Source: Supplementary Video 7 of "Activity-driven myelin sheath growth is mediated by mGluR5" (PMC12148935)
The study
The authors use drugs, mutants, calcium imaging and optogenetic stimulation in living zebrafish larvae to test what the glutamate receptor mGluR5 does in myelin, the sheaths that oligodendrocytes wrap around axons.

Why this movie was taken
It belongs to a set comparing wild-type and grm5a−/− grm5b−/− double-mutant larvae (both mGluR5 genes disrupted), each given vehicle (DMSO) or the mGluR5 agonist CHPG. This one is a mutant given CHPG, shown as raw data without event-detection overlay. In these experiments larvae also received the sodium channel blocker MS222 to lower network activity. Myelinating oligodendrocytes express the membrane-tethered calcium sensor GCaMP7s (mbp:memGCaMP7s), brighter when calcium rises. Signal is in false colour, apparently from black and blue (low) through purple to red (high). Single panel, small field of dorsal spinal cord. Recordings were confocal stacks of ten planes at about 1 per second for about 7 min, in larvae of about 3 days; this file has 101 frames, with playback timing not stated. No clock or scale bar is visible.

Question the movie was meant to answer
In a mutant larva given the agonist, does the calcium signal in myelin change over time, and if so where, how strongly and for how long?

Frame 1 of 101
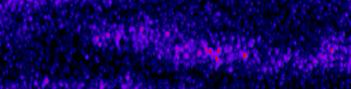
Oligodendrocytes in the larval dorsal spinal cord are wrapping axons, and their membrane-tethered GCaMP7s reports calcium just beneath the sheath and process membrane. The irregular elongated band running along the field, with parts of others at its edges, is probably myelin sheath membrane, perhaps several sheaths bundled together.

In other zebrafish work, nascent sheaths show local calcium transients that neuronal activity can induce, and their pattern predicts whether a sheath elongates or retracts (PMC10767123). In spinal cord cultures, blocking action potentials left the frequency of oligodendrocyte calcium events unchanged (PMC11151195), so quiet axons do not mean quiet myelin. mGluR5 is a Gq-coupled receptor: glutamate normally activates phospholipase C, which makes IP3 and releases calcium from the endoplasmic reticulum. CHPG should engage that route directly, while MS222 quiets the axons that would otherwise supply glutamate. With both grm5 genes disrupted, the agonist has lost its intended target, so any transients here would come from other receptors, channels or spontaneous store release. One of those receptors could be mGluR1, which CHPG also activates in rat neurons made to express it (PMC3416681).

At this moment the sensor signal is low to moderate along the band, with a few brighter specks mid-band. Those specks are as small as the surrounding detector noise, and resting signal also scales with the amount of membrane, so one frame cannot establish a calcium event.

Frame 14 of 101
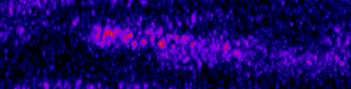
Calcium appears to be rising slowly in one stretch of sheath membrane, at the end of the band that terminates within the field. GCaMP7s signal there is patchy at first, becomes more continuous by about frame 10, and is strongest at frames 12 to 14. Individual bright grains still move from frame to frame, but the stretch as a whole has gained signal. The middle of the band changes much less and its opposite end does not brighten, so this looks like a local, modest rise rather than a cell-wide one; a small focus shift could mimic part of it.

Because the larva lacks functional mGluR5, CHPG acting on that receptor should not be the cause. Calcium entry through membrane channels or store release downstream of another receptor is more likely, but the movie cannot separate these. The bright mid-band specks in frame 1 did not persist, which supports reading them as noise.

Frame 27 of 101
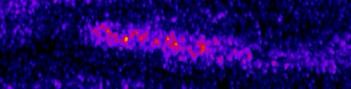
Calcium is rising inward along this sheath from its terminating end. The tip had already brightened by more than half by frames 12 to 14; the middle makes a comparable gain only around frames 23 to 27, roughly ten frames later. By then raised GCaMP7s signal is nearly continuous across both. Individual grains flicker, but the order of the rise is graded along the sheath, so the event is broader than the end-restricted rise noted earlier.

In the middle, the rise follows one side of the band. The opposite side next to the junction stays at its starting level, as do the fainter continuation and the neighbouring membrane. This argues against a general brightness or focus change, and suggests that the middle contains two closely apposed sheaths or membrane compartments, only one of which is responding. The inward progression would suit slow spread from the end, perhaps aided by store release, though staggered local entry along the sheath is not excluded. Either way, this mutant's myelin can probably still raise calcium without mGluR5.

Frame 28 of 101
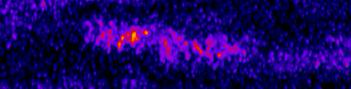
Calcium in the sheath stays raised through this single-frame step, with no change beyond flicker. GCaMP7s signal still spans both the terminating end and the responding side of the middle. The brightest grains sit in different places from one frame before, and the signal between the two parts looks slightly weaker, but both differences are within the usual frame-to-frame variation, so they do not show separate hotspots or calcium moving along the sheath. The neighbouring membrane also only flickers, so the rise remains confined to this stretch.

The build-up of the preceding frames was slow, less than about two percent of the signal per frame, so one step is too short to tell continued rise from a halt. If the rise is continuing, calcium entry or store release still exceeds removal by pumps and exchangers; if it has halted, the two are about equal. Nothing new here distinguishes the possible mGluR5-independent sources.

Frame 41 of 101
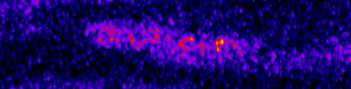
The calcium rise in this sheath is slowing as it approaches a high level. GCaMP7s signal at the very tip has levelled off since about frame 32, while the middle still gains a little, so that by frame 39 the elevation is nearly continuous and the sheath carries close to twice its starting signal at the terminating end. The brightest grains keep changing place without any consistent direction. The fainter continuation, the neighbouring membrane and the opposite side of the middle only flicker.

The rise has now lasted more than 30 frames: over half a minute at one frame per second, or over two minutes if the file spans the full recording. A single brief opening of channels would probably have been cleared by now, so continued entry or repeated store release, increasingly matched by pumps and exchangers, fits better. Because membrane lying directly alongside does not respond, the boundary of the event probably follows the outline of one sheath. Without mGluR5, this sheath can apparently build a long, local calcium rise, though its trigger remains unknown.

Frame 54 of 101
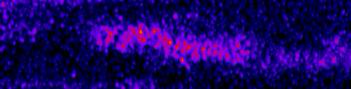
Calcium in the sheath passes its highest level and begins to fall. GCaMP7s signal is strongest at about frames 40 to 48, then declines first at the terminating end, which by frames 49 to 54 has lost roughly a quarter of its gain, while the middle loses much less. Individual grains flicker, so the decline appears only when the stretch is compared over several frames. The fainter continuation, neighbouring membrane and the opposite side of the middle do not change with it.

Removal by pumps and exchangers has therefore begun to exceed supply at the end where the rise started, so recovery may follow the same order as onset. The climb took more than 30 frames, over half a minute at one frame per second or more than two minutes if the file spans the whole recording. That slow course favours supply that is prolonged and then wanes, probably through membrane channels or store release driven by something other than mGluR5.

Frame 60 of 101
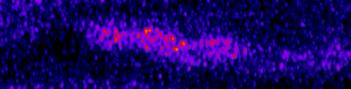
The sheath continues its slow calcium recovery. GCaMP7s signal still covers the terminating end through the middle, but the stretch as a whole keeps losing signal and by frame 60 holds roughly seventy percent of its peak gain. The tip has fallen furthest. Strong grains at frames 56 and 60 come and go on top of this decline and do not reverse it. The gap before the fainter continuation fills in slightly at frame 57 but is dim again by frame 60, so calcium has not clearly moved into that membrane.

GCaMP7s itself is slow to release calcium; in worm neurons its membrane-tethered form decayed slowest of the versions compared (PMC10542313). That could blur closely spaced bursts of entry or store release into an apparently smooth level, but is unlikely to explain a rise and fall spread over so many tens of frames. Calcium supply is probably waning gradually, so that pumps and exchangers gain on it, and the movie cannot say whether that supply is continuous or pulsed.

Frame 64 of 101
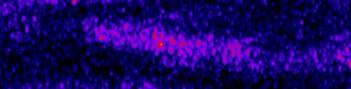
Calcium in the sheath drops more clearly over these four frames. GCaMP7s signal at the terminating end falls from well above to little more than half of its peak gain by frames 63 and 64, and the middle also weakens slightly. The loss of bright grains here is part of a decline already under way, so pumps and exchangers are now outpacing supply along the responding sheath.

The dim gap before the fainter continuation carries slightly more signal from frame 61 on, and the far part of the continuation has a few brighter grains at frame 64. These grains appear and vanish between frames without advancing from the raised stretch, so they do not show calcium moving along the sheath. Because the continuation and neighbouring membrane keep their overall level while this stretch fades, a general loss of sensor brightness or focus is unlikely. The source of the slow, mGluR5-independent calcium rise remains unresolved.

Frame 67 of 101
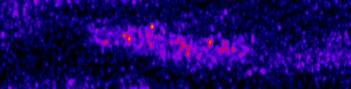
Calcium in the sheath changes little over these three frames, resting at about half of its peak gain. GCaMP7s signal remains raised from the terminating end through the middle, and bright grains return at frames 65 and 67 in new places without restoring the level lost before frame 64. Recovery therefore pauses or proceeds too slowly to see in so short a step.

The fainter continuation carries low signal in all of these frames, and a few grains appear near the gap at frames 65 to 67. The gap stays dimmer than the raised stretch and nothing advances across it. This could be a weak calcium rise there or just resting sensor in thinner membrane, and three frames cannot separate them. The neighbouring membrane beyond the terminating end only flickers, so what is left of the elevation is still local. Its mGluR5-independent source is still unidentified.

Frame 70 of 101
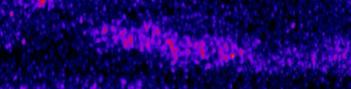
Calcium in the sheath shows no further clear change over these frames and is still at about half of its peak gain. GCaMP7s signal runs from the terminating end through the middle at frames 68 to 70, with its brightest grains in new places each time, and the middle now carries slightly more signal than the end. Around the gap, signal is slightly more continuous at frame 69, but this does not strengthen by frame 70, so calcium has not clearly spread into the fainter continuation. The neighbouring membrane beyond the terminating end gains one bright spot at the field edge in frame 70 only, too brief to call an event.

The sheath has risen and then lost about half of that rise, while membrane around it kept its level and place. A lasting focus shift would not do this to one stretch alone, so a true calcium event is the better reading. Its time course, tens of frames up and tens of frames down, suits supply that slowly waned while pumps and exchangers kept working, without mGluR5.

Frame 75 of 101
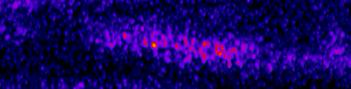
Calcium falls a little further at the terminating end while the middle holds. GCaMP7s at the very tip, where the rise began, is now close to its starting level, and the terminating end as a whole keeps only about a third of its peak gain by frames 71 to 75. Brighter grains at frames 73 and 74 do not change that level. The middle keeps roughly half of its gain. Pumps and exchangers have therefore brought the end nearer to rest first, the same order in which the two parts rose.

This could mean that calcium supply stopped earlier at the end, or that removal is stronger there. The grains show no travelling wave. The fainter continuation stays low across the gap. Beyond the terminating end, the bright spot of frame 70 is gone by frame 71, and the weak grains at frames 74 and 75 do not build into a neighbouring event. What remains of the elevation is local and no longer depends on a general brightness change.

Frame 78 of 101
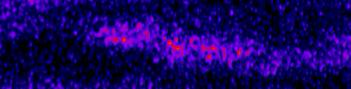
Calcium in the sheath stays partly elevated, with no clear change over these frames. GCaMP7s at the terminating end, sparse at frame 75, is somewhat more continuous by frame 78, but its level remains far below the peak. The middle keeps about half of its gain. Recovery is therefore incomplete, and too slow to follow over three frames.

A narrow, dimmer link separates the two parts at frames 77 and 78, much as at frame 28 before it filled in. It could mean thinner membrane there or flicker. Two neighbouring sheaths also remain likely, but the boundary between them probably runs lengthwise: the earlier rise passed from the end along one side of the middle, while the other side has stayed at its starting level throughout.

The faint continuation stays low, and neighbouring membrane beyond the terminating end only flickers. The mGluR5-independent source is no clearer.

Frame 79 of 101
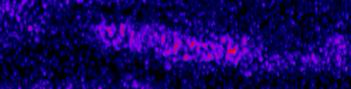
Calcium in the sheath keeps its reduced level through this single step, with no clear further recovery or spread. The narrow link between the terminating end and the middle, dim at frames 77 and 78, carries signal again at frame 79, so GCaMP7s is nearly continuous across both. A dip that fills within one frame is most simply flicker and gives little support to a lasting calcium dip there.

The terminating end loses its two brightest grains but keeps moderate signal, too small and brief a change to read as clearance. The side of the middle that never joined the slow rise is still at its starting level, and the faint continuation and neighbouring membrane only flicker. About half of the gain persists in the responding part of the middle, so some calcium supply may continue there without mGluR5, or removal may simply be slow.

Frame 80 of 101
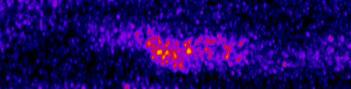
Calcium jumps abruptly in the part of the middle nearest the terminating end. Many neighbouring grains of GCaMP7s signal brighten together, and the signal along one side of the band there rises about two and a half times within a single frame, far beyond flicker. It also differs in tempo: the first rise took tens of frames. The brightening is strongest at a sharp edge beside the junction, and weaker along most of the rest of the middle.

The new event fills the side of the middle that had stayed at its starting level throughout the slow rise. It therefore probably belongs to a second sheath, or another process, that ends at that sharp edge and lies against the first one. The terminating end keeps its average level even though it loses bright grains, and neighbouring membrane keeps its place and brightness, so tissue movement or a focus change is an unlikely cause. A sudden channel opening or burst of store release could do this without mGluR5, but the trigger is not visible.

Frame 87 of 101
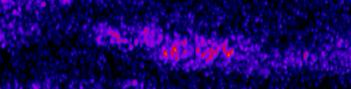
The sudden calcium rise in the near part of the middle fades within a few frames. GCaMP7s signal there is still about three quarters of its jump at frames 81 and 82, drops to below half by frame 83, and declines more slowly to about a fifth by frame 87. At the sharp edge it is largely gone after one frame, while slightly further inward it holds through frame 82, so calcium may spread away from that end, although the noise makes this tentative. The half-life is about three frames, some three seconds at one frame per second or about 12 seconds if the file spans the recording.

This fast rise and slower fall would suit a burst of channel entry or store release, followed by clearance through pumps and exchangers. The once-dark strip empties gradually along with the rest, as a calcium transient should and a lasting tissue shift would not. The terminating end does not take part; it stays low, with only about a quarter of its earlier gain. A fast transient beside a slowly recovering sheath is further evidence of signalling that does not need mGluR5.

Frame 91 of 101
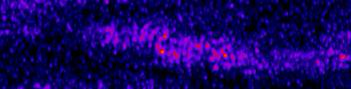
Calcium from the fast transient is nearly cleared, and no second burst follows. GCaMP7s on that side of the middle stays only slightly above its earlier level through frame 91. In the sheath that rose slowly, the terminating end is low, keeping about a fifth of its peak gain, and the middle also continues to lose signal gradually. Stronger grains at frames 89 and 91 are flicker. Pumps and exchangers are therefore returning both events toward rest.

The gap and the fainter continuation are on average about a tenth brighter than just before the transient, and look slightly more even at frames 90 and 91. This could be weak calcium spread into membrane joined to the second sheath, but nothing is seen advancing into it and the difference is small. The edge between them looks abrupt and straight at frames 89 and 90, then softens by frame 91; such straightness is probably compression and says nothing about a diffusion barrier. Neighbouring membrane only flickers.

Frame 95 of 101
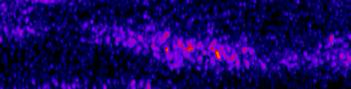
Calcium in the slowly responding sheath drifts further toward rest, and there is no second burst like that of frames 80 to 85. GCaMP7s in the middle gains several strong grains together at frame 92, but they are fewer by frame 93, so this is within the usual flicker. The terminating end is now close to its level at the start of the recording, and the side of the middle that carried the fast transient is almost back to its own.

The middle is the stronger part, whereas the early rise was strongest at the end. The end has simply recovered further: it rose first and fell first, which would suit supply that ceased there earlier or faster removal.

The slightly more even signal in the fainter continuation at frame 91 does not build, and the gap is dim again by frame 95. Neighbouring membrane beyond the terminating end shows a few more grains at frames 93 to 95, too weak and changeable to call an mGluR5-independent event there.

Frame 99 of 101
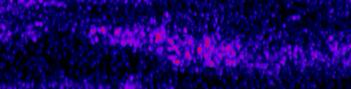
Calcium at the terminating end remains close to its starting level, while the middle keeps about a third of its peak gain. The strongest mid-sheath grains of frame 95 are gone by frame 97, and GCaMP7s there is moderate. The terminating end is patchy at frames 97 and 98 and looks more continuous at frame 99, with hardly any change in average level. Pumps and exchangers have thus nearly reversed the slow rise where it began, and recovery of the middle is incomplete. No second burst occurs.

The gap before the fainter continuation carries weak signal from frames 96 to 99. It does not strengthen or advance, and bright grains at the far end of the continuation at frame 98 are gone in the next frame, so thin membrane at resting calcium explains it as well as spread does. The neighbouring membrane beyond the terminating end dims around frame 97 and partly regains signal by frame 99, within its usual flicker.

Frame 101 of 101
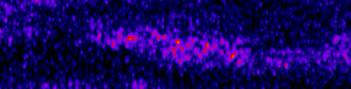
The recording ends with most of the slow calcium rise reversed. GCaMP7s gains a few stronger grains and a little average signal at the terminating end in frames 100 and 101, and in the middle in frame 101, which is too short to tell a new rise from flicker. The fainter continuation also has a few grains, but a dim gap still separates it from the middle, and neighbouring membrane only flickers.

Overall, this mutant's myelin shows two local calcium events. The first rises slowly from the terminating end, peaks near frames 40 to 48 and falls to half by roughly frames 60 to 74, earlier at the end than in the middle; at the end it stays above half height for about 40 frames or more (some 40 seconds at one frame per second, or nearly three minutes if the file spans the recording). The second starts at frame 80 in membrane alongside, more than halves by frame 83 and is nearly gone by about frame 92. Both probably reflect channel entry or store release without mGluR5. This movie alone cannot show whether CHPG had any effect.

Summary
Oligodendrocytes wrap axons in myelin. Calcium in their sheaths rises through membrane channels or store release, and pumps and exchangers clear it. Here mGluR5, the intended target of CHPG, is disrupted, and MS222 quiets axonal activity. Membrane-tethered GCaMP7s nevertheless reports two local calcium events. The first starts at the terminating end of one sheath by about frames 10 to 14, extends inward along one side of the middle by about frames 21 to 27, is highest around frames 40 to 48, and then declines. It has lost about half its gain by frame 70, and from about frame 93 the terminating end is near its starting level while the middle keeps about a third of its gain. The second begins abruptly at frame 80 on the other side of the middle, which had been quiet, more than halves by frame 83 and is nearly gone by about frame 92. The continuation and neighbouring membrane stay almost flat.

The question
The calcium signal does change in the mutant given agonist. In the first event the displayed signal roughly doubles at the terminating end and rises less in the middle. It stays above half height for about 40 frames: 40 seconds at one frame per second, or nearly three minutes if the file covers the recording. In the second it rises about two and a half times in one frame and has a half-life of about three frames. Surrounding membrane keeps its place and level, so movement or focus drift explains neither. The study's own event-detection version of this recording also marks an event growing from the terminating end and shrinking again, and a later, smaller one near the junction.

The companion recording of a vehicle-treated mutant also shows a slow rise and fall, while the wild-type larva given CHPG shows a steeper and larger event, rising within several frames and half over in about 14. These are single, selected examples with unknown display scaling. They fit a mutant that does not need CHPG to signal, but cannot show whether CHPG acted here or whether losing mGluR5 changed event number or size.

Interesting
First, the two events occupy opposite sides of the same band, so two closely apposed sheaths probably signal independently. Confidence is moderate to high. A calcium-insensitive membrane marker in sparsely labelled sheaths would confirm their outlines.

Second, the slow event both starts and recovers earlier at the terminating end than in the middle, with a lag of roughly ten frames in both. This suggests a source at the sheath end with slow inward spread, or staggered local entry. Confidence is moderate, because flicker hides any sharp front. Faster imaging with store release or channel entry blocked in turn would separate these.

Third, a slow and a fast event occur without mGluR5, hinting at sources with different kinetics. Confidence that both occurred is high; that their sources differ is low. CHPG can also activate mGluR1 in rat neurons made to express it (PMC3416681), so an effect of the agonist through that receptor is possible. Repeats in vehicle-treated mutants, with an mGluR1 blocker and with channel or store blockers, would test this.

